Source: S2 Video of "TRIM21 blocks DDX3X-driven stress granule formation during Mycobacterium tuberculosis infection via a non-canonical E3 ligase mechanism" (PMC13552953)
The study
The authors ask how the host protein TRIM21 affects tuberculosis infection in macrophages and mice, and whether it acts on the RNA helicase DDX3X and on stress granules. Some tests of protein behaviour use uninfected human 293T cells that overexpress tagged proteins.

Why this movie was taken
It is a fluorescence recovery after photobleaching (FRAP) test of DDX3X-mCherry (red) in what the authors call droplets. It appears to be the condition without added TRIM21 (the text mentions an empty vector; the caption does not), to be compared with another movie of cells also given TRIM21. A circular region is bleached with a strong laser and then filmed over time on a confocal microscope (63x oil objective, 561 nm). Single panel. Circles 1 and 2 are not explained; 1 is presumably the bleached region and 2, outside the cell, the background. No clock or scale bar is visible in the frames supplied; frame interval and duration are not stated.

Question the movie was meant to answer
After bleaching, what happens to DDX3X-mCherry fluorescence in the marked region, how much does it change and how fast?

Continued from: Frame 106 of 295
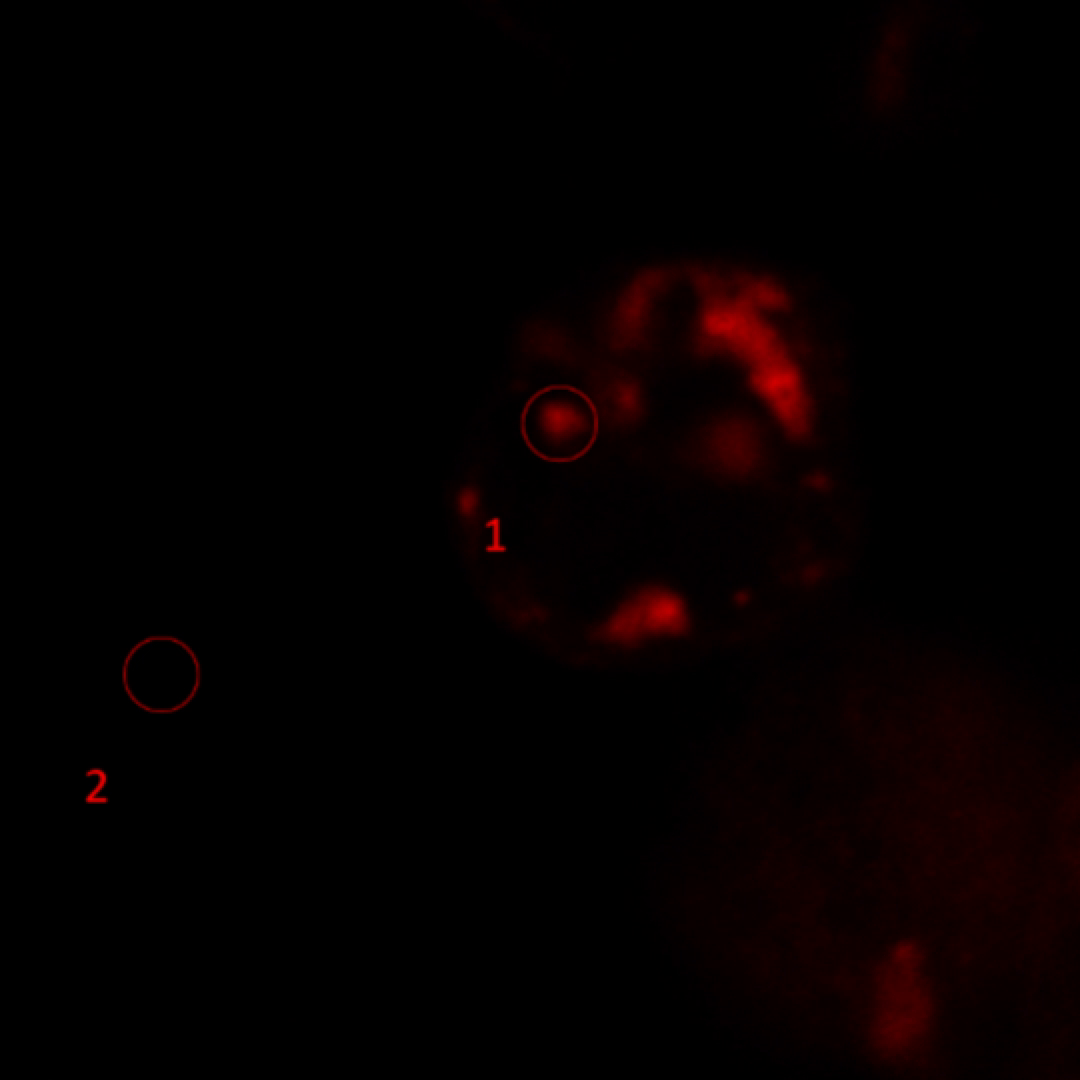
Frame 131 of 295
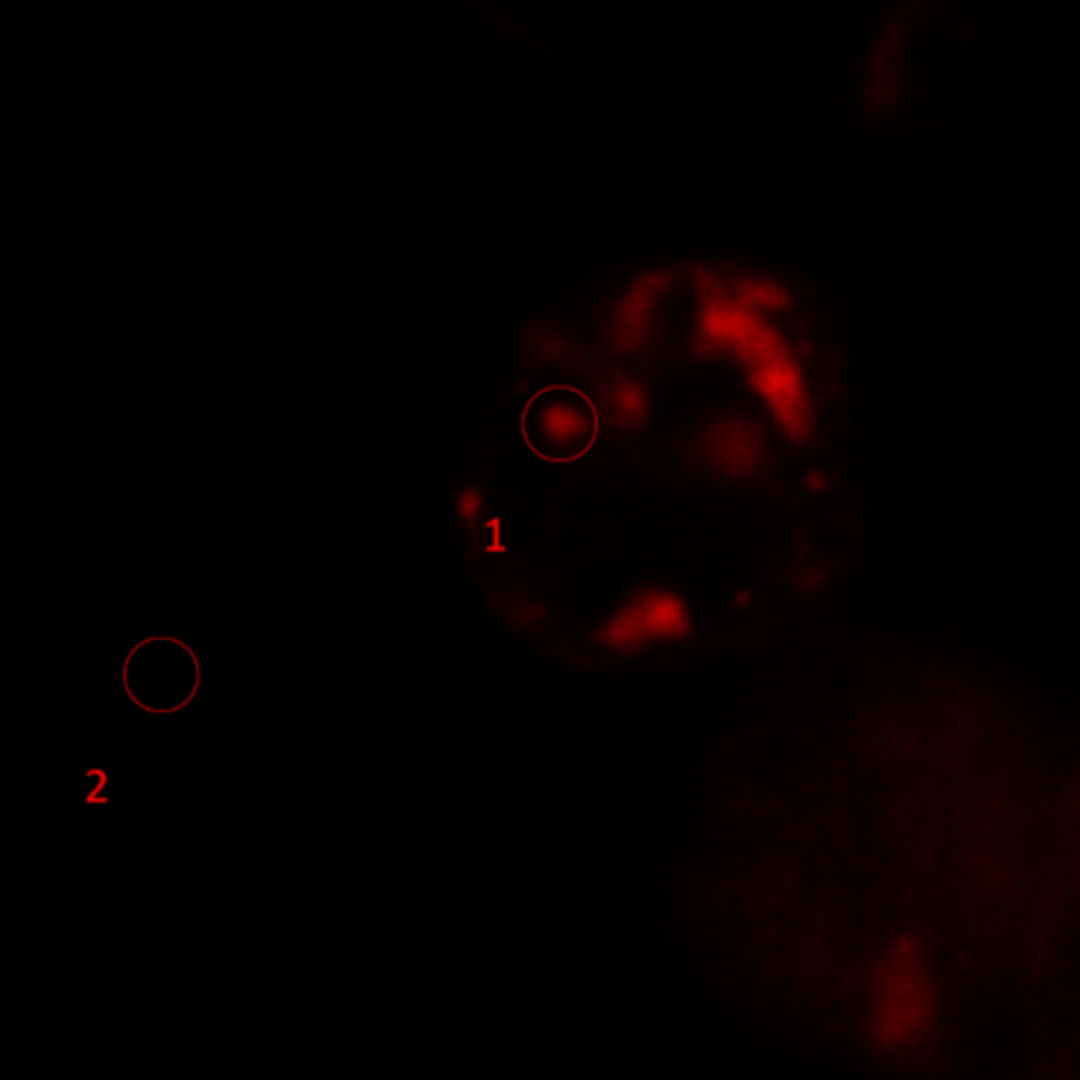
DDX3X recovery in the bleached body pauses: the circled spot ends frame 131 no brighter than at frame 106, after a slight dip, holding a little over half of its lost fluorescence. A pause of this length could mean that arrivals and departures are temporarily close to balance. It also coincides with small movements of the bodies, so a minor change in how the optical section cuts this body could hide a slow gain; the pause alone does not show that the remaining DDX3X is immobile. The curved mass and wedge show no clear further dimming.

The circled body, the small body beside it, the punctum at the cell edge and the wedge shift very slightly in a similar direction, largely keeping their spacing and showing no sign of fusing. The curved mass hardly moves. This probably reflects slight movement of part of the cell carrying those bodies along, rather than independent travel. The small body becomes sharper and brighter at its core, which fits a small focal change. The circled body stays well inside its circle, so the shift itself should not distort the recovery reading.

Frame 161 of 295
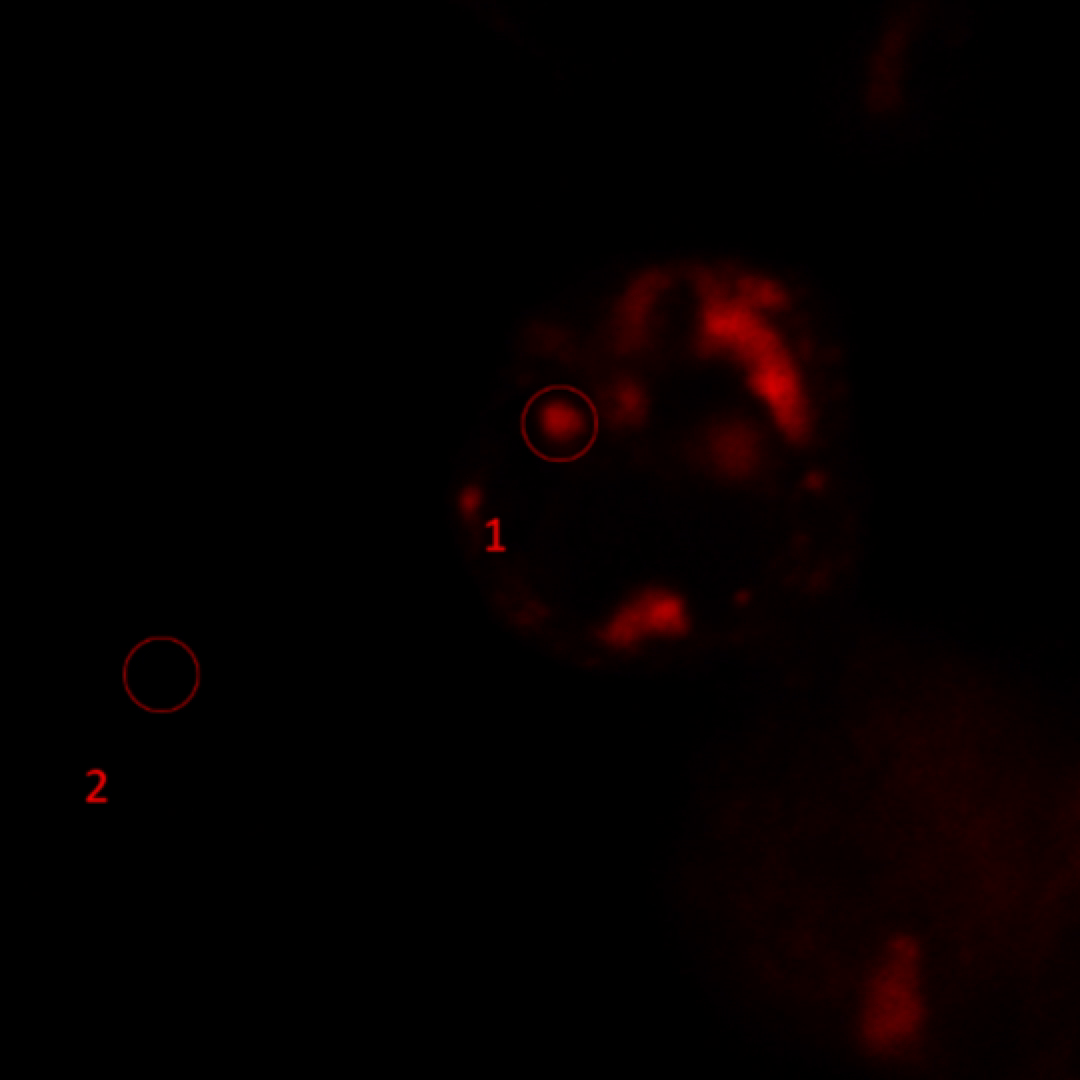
DDX3X recovery resumes in the bleached body: the circled spot climbs from about 54% to about two thirds of its lost fluorescence between frames 131 and 161, the largest gain since the early phase. The spot also looks slightly rounder and fuller. This is the late rise expected from a slowly exchanging fraction or from entry limited by a sparse pool, so the pause before it was not an end point. A small change in how the optical section cuts the body could add to the gain, because the bodies also shift back slightly here.

The small body beside it becomes somewhat dimmer and less sharply defined than at frame 131, and the circled body clearly outshines it. The curved mass and the wedge change by only a few percent, which argues against cell-wide imaging bleaching. The small body is probably moving partly out of focus, or it may be losing some DDX3X; the two bodies remain separate, and nothing shows direct transfer between them.

In the neighbouring cell, the elongated body shifts sideways and its edges change without rounding up, consistent with continued passive jostling.

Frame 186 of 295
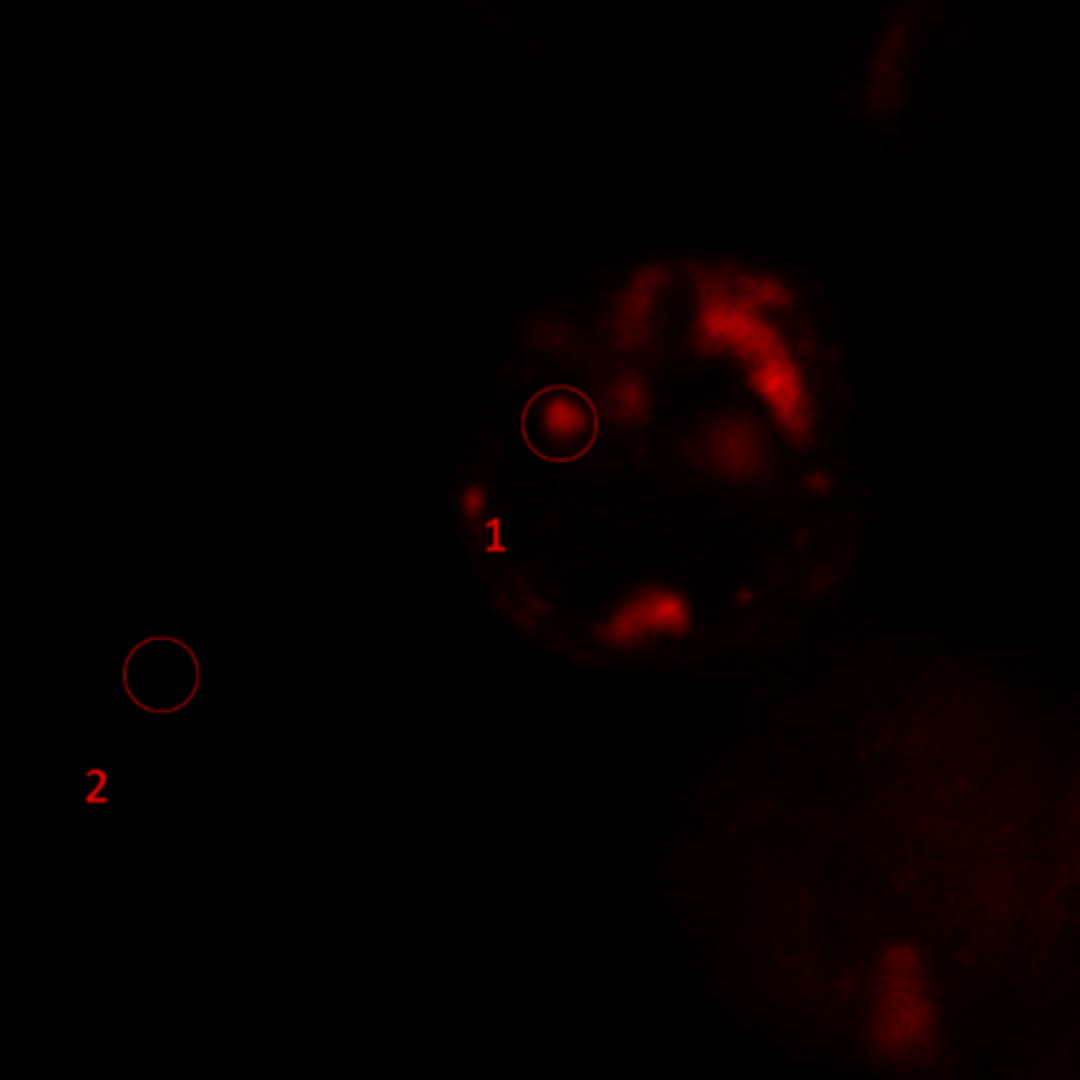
DDX3X in the bleached body holds nearly level between frames 161 and 186, with about two thirds of the lost fluorescence restored. The circled spot keeps its fuller, rounded look, and its brightest part gains only slightly. Recovery has thus come in uneven steps after the fast start, and slow exchange may continue within this lull, because movement and focus affect small differences. The dark remainder is too large to be explained by the bleach having emptied the cell's pool, unless most of the other bodies do not share their DDX3X. Slowly exchanging or tightly held protein is the more likely reason.

The small body beside it becomes slightly fainter at its core while the circled body hardly gains. This argues against a drain into the bleached body and fits a change in focus better. The circled body and the punctum at the cell edge drift slightly inward together, as bodies carried by the surrounding cytoplasm would.

In the neighbouring cell, the elongated body shifts and straightens slightly but stays elongated, while the surrounding diffuse pool shows no clear change. Its DDX3X is thus probably being moved as an assembly, with no visible sign of dissolving.

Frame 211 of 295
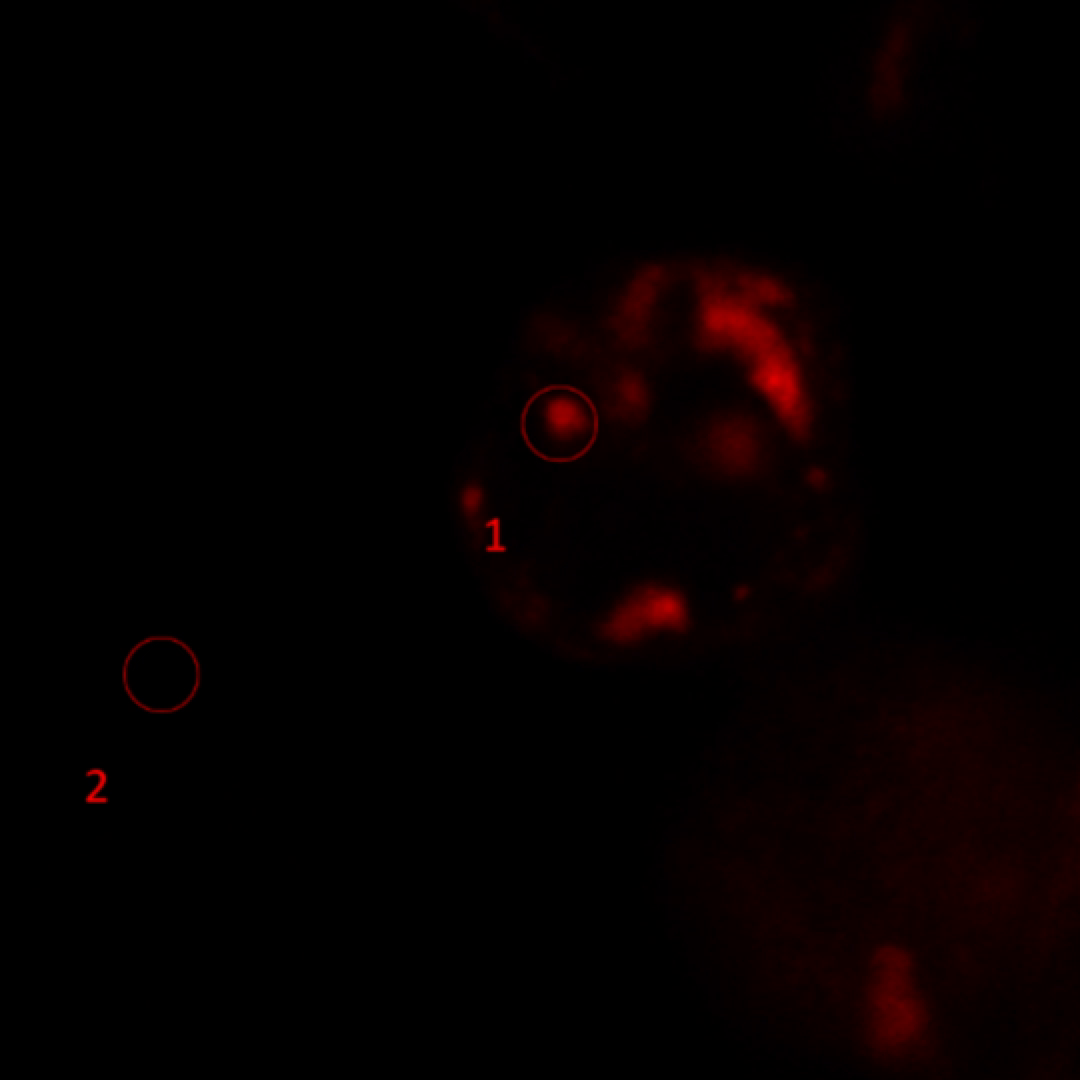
DDX3X in the bleached body stays level between frames 186 and 211: the circled spot shows no clear gain beyond flicker and keeps its compact, rounded form, still with about two thirds of its lost fluorescence restored. The whole cell dims by one or two percent over the same frames, so a small gain could be masked. Incoming and departing DDX3X may be close to balance, or the slow rise may simply be too gentle to see over this stretch. Tightly held DDX3X or slow supply remains the likelier reason for the shortfall than a depleted fluorescent pool.

The small body beside it neither fades further nor merges with the circled one, again giving no sign of a drain. In the target cell, the wedge, the round interior body and several puncta shift slightly in the same direction, largely keeping their spacing, while the neighbouring cell's elongated body moves sideways and its upper part narrows. Because the two cells do not move alike, stage drift alone is unlikely; slight movement of each cell or its cytoplasm probably carries these DDX3X assemblies along.

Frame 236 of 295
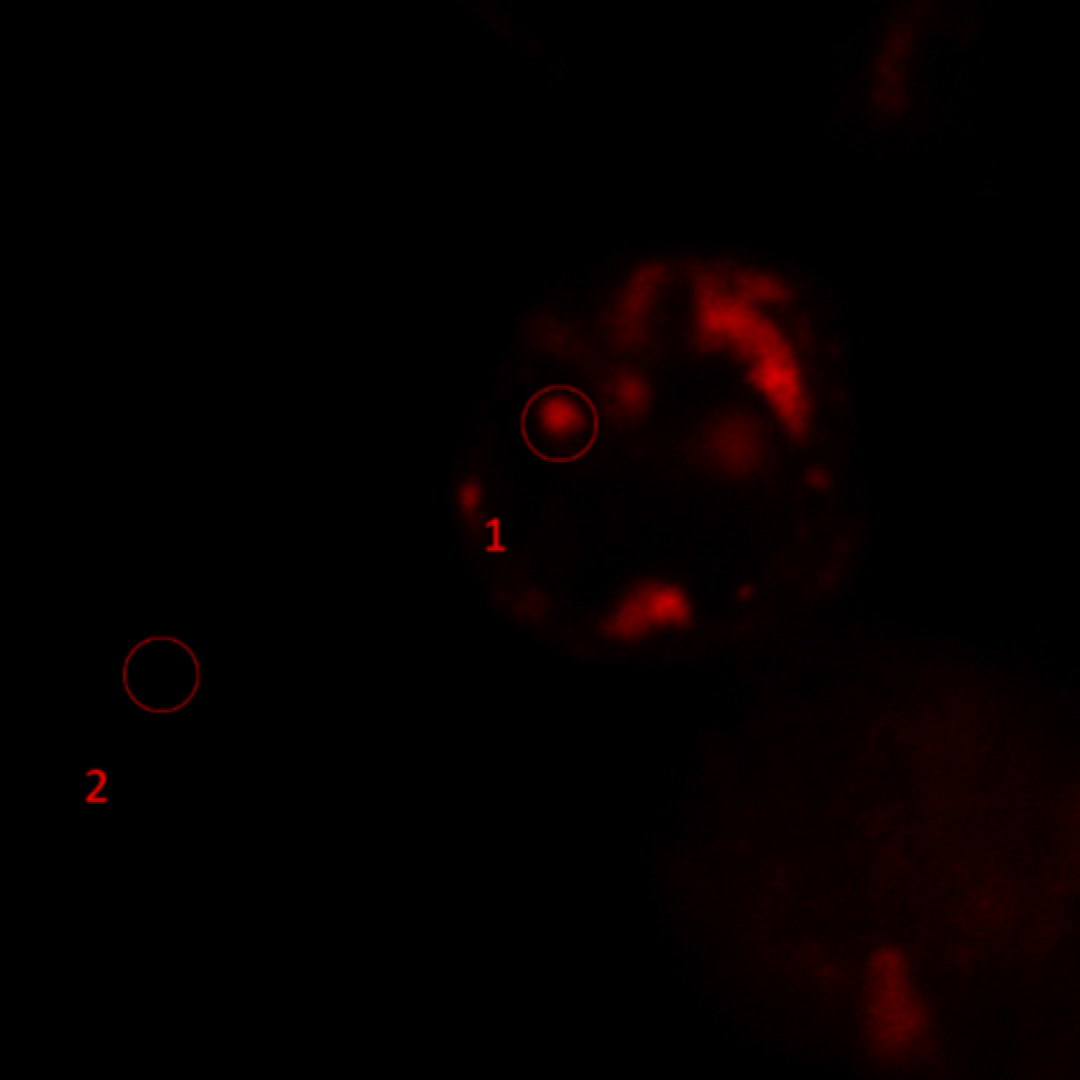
DDX3X recovery edges upward again: between frames 211 and 236 the circled spot rises from about 67% to 72% of its lost fluorescence, with its brightest part gaining as well, while the body stays compact. The level stretch before this was therefore not a final balance, and some DDX3X is probably still being replaced slowly. The whole cell regains about two percent over the same frames, probably from a small focus change, so part of the gain may not be exchange.

The small body beside it looks more defined again. That both bodies brighten together argues against transfer between them and fits a small focus change acting on this part of the cell. The circled body and the edge punctum shift slightly outward while the wedge moves slightly the other way, so the DDX3X assemblies are not simply translating together. Slight cytoplasmic or cell-shape movement probably carries them; none visibly fuse.

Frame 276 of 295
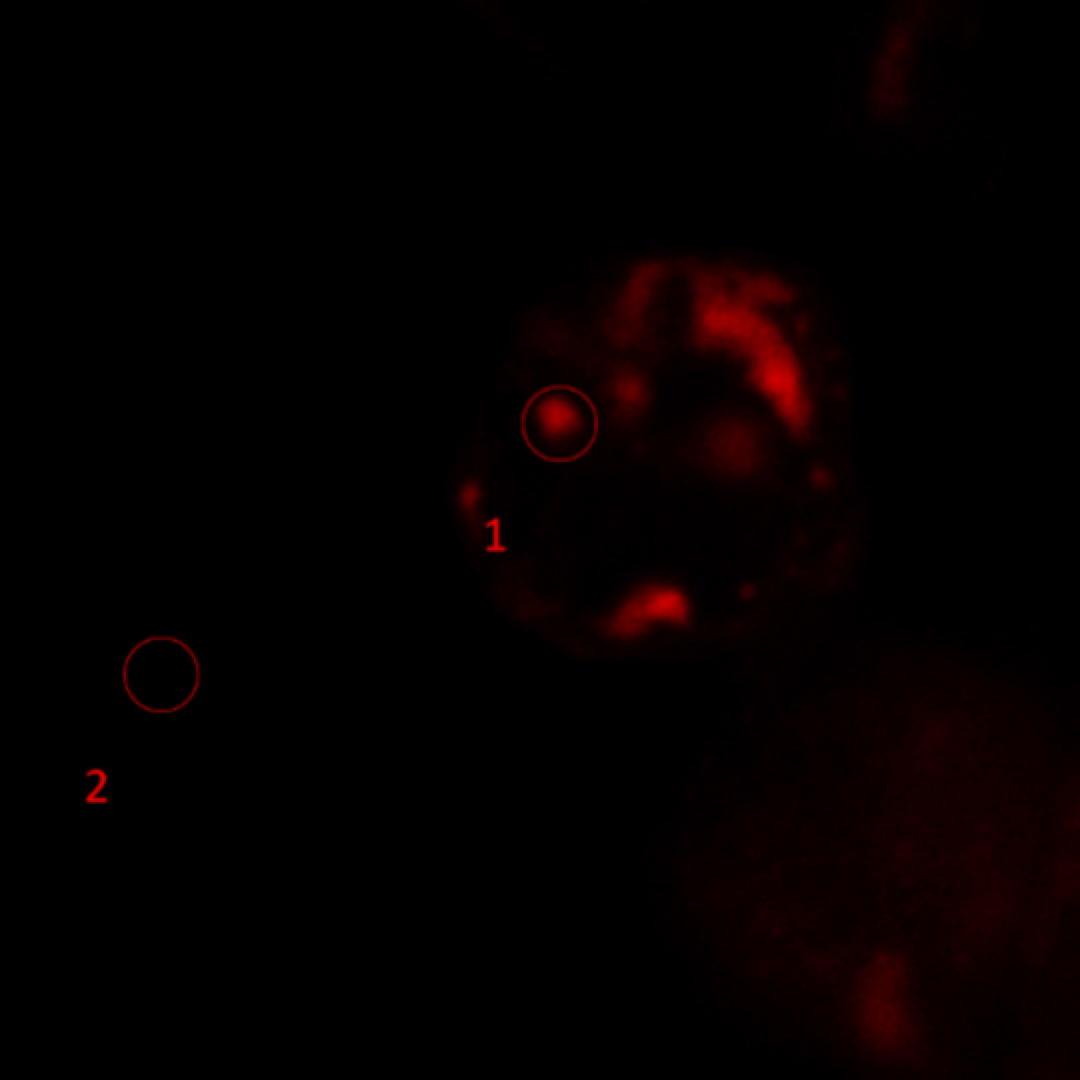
DDX3X in the bleached body is approaching a plateau: between frames 236 and 276 the circled spot creeps from about 72% to 76% of its lost fluorescence, the slowest sustained rise so far. This body has thus shown a fast early return followed by a long, uneven slow one. Most of its DDX3X probably exchanges, and the remaining quarter is either very slow or tightly held. The small body beside it keeps its signal, while the faint DDX3X haze between the two thins by about a quarter and they sit slightly farther apart. They are therefore becoming more distinct rather than fusing, although focus could contribute.

The wedge bends into a slightly smoother arc without rounding up, so this DDX3X assembly deforms a little, probably as its surroundings shift. In the neighbouring cell, the elongated body moves sideways and becomes about 15% dimmer, while the diffuse pool around it does not brighten. That gives no support for DDX3X dissolving into the cytoplasm; the body is more likely tilting or moving partly out of focus. The target cell shows no matching loss, which argues against general imaging bleaching.

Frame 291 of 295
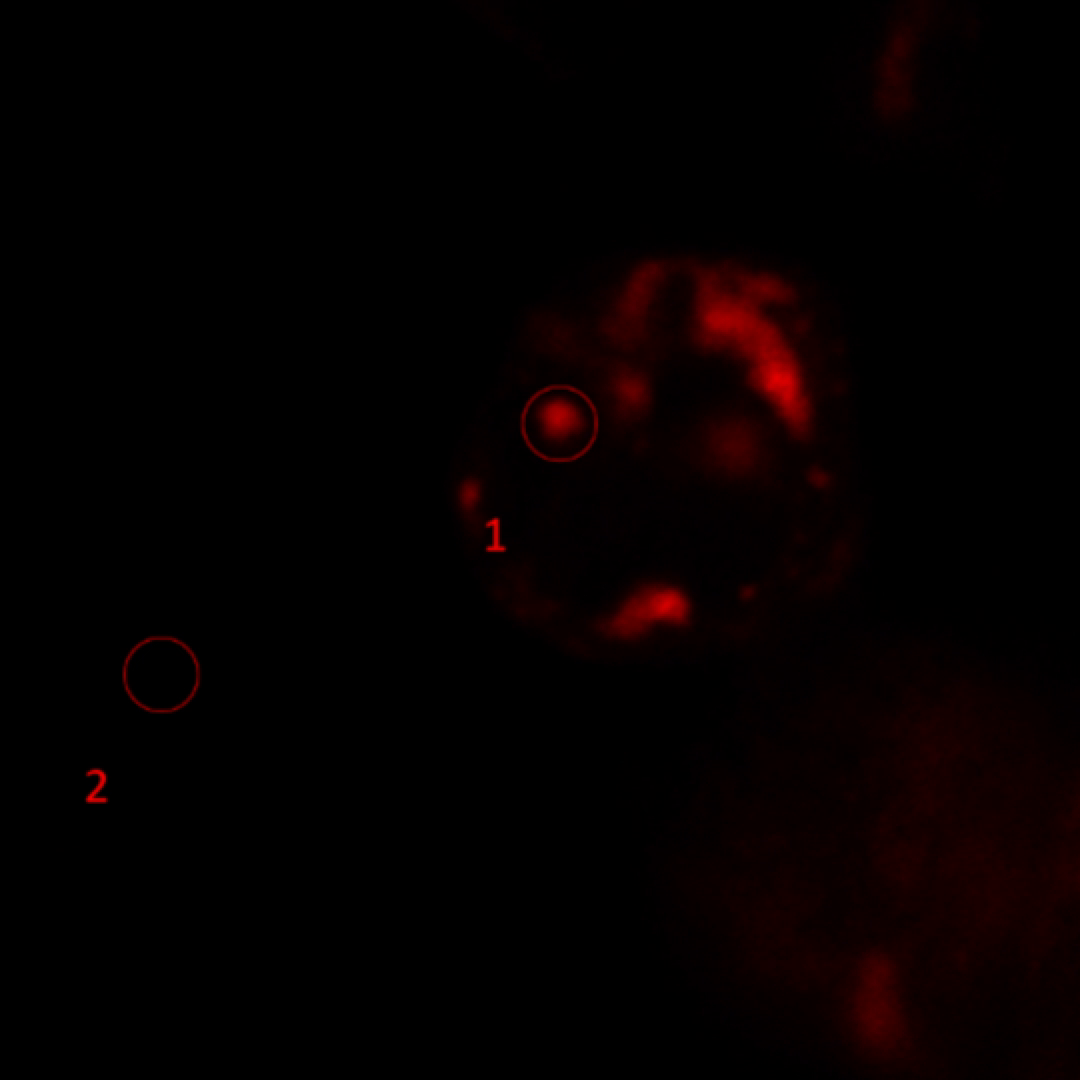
DDX3X in the bleached body closes the movie close to level: the circled spot shows no gain beyond flicker between frames 276 and 291, with about three quarters of the bleached fluorescence restored, and it stays compact and separate from its neighbour. The answer for this one body is therefore a fast early return, then a long, uneven slow rise that only now flattens. Most likely, unbleached DDX3X entered from the cytoplasm and replaced darkened molecules until arrivals and departures nearly balanced. Fast reversal of an mCherry dark state is a poor explanation for so prolonged a rise: one such state recovers in about a millisecond (PMC13034455). Slower spontaneous reversal could still add a little.

The curved mass and wedge keep their brightness and irregular outlines, so larger DDX3X assemblies persist without relaxing into spheres. The neighbouring cell's elongated body shifts sideways again but fades no further, which fits movement or tilting better than dissolution. Whether TRIM21 alters DDX3X mobility can be judged only against the companion condition and replicate measurements.

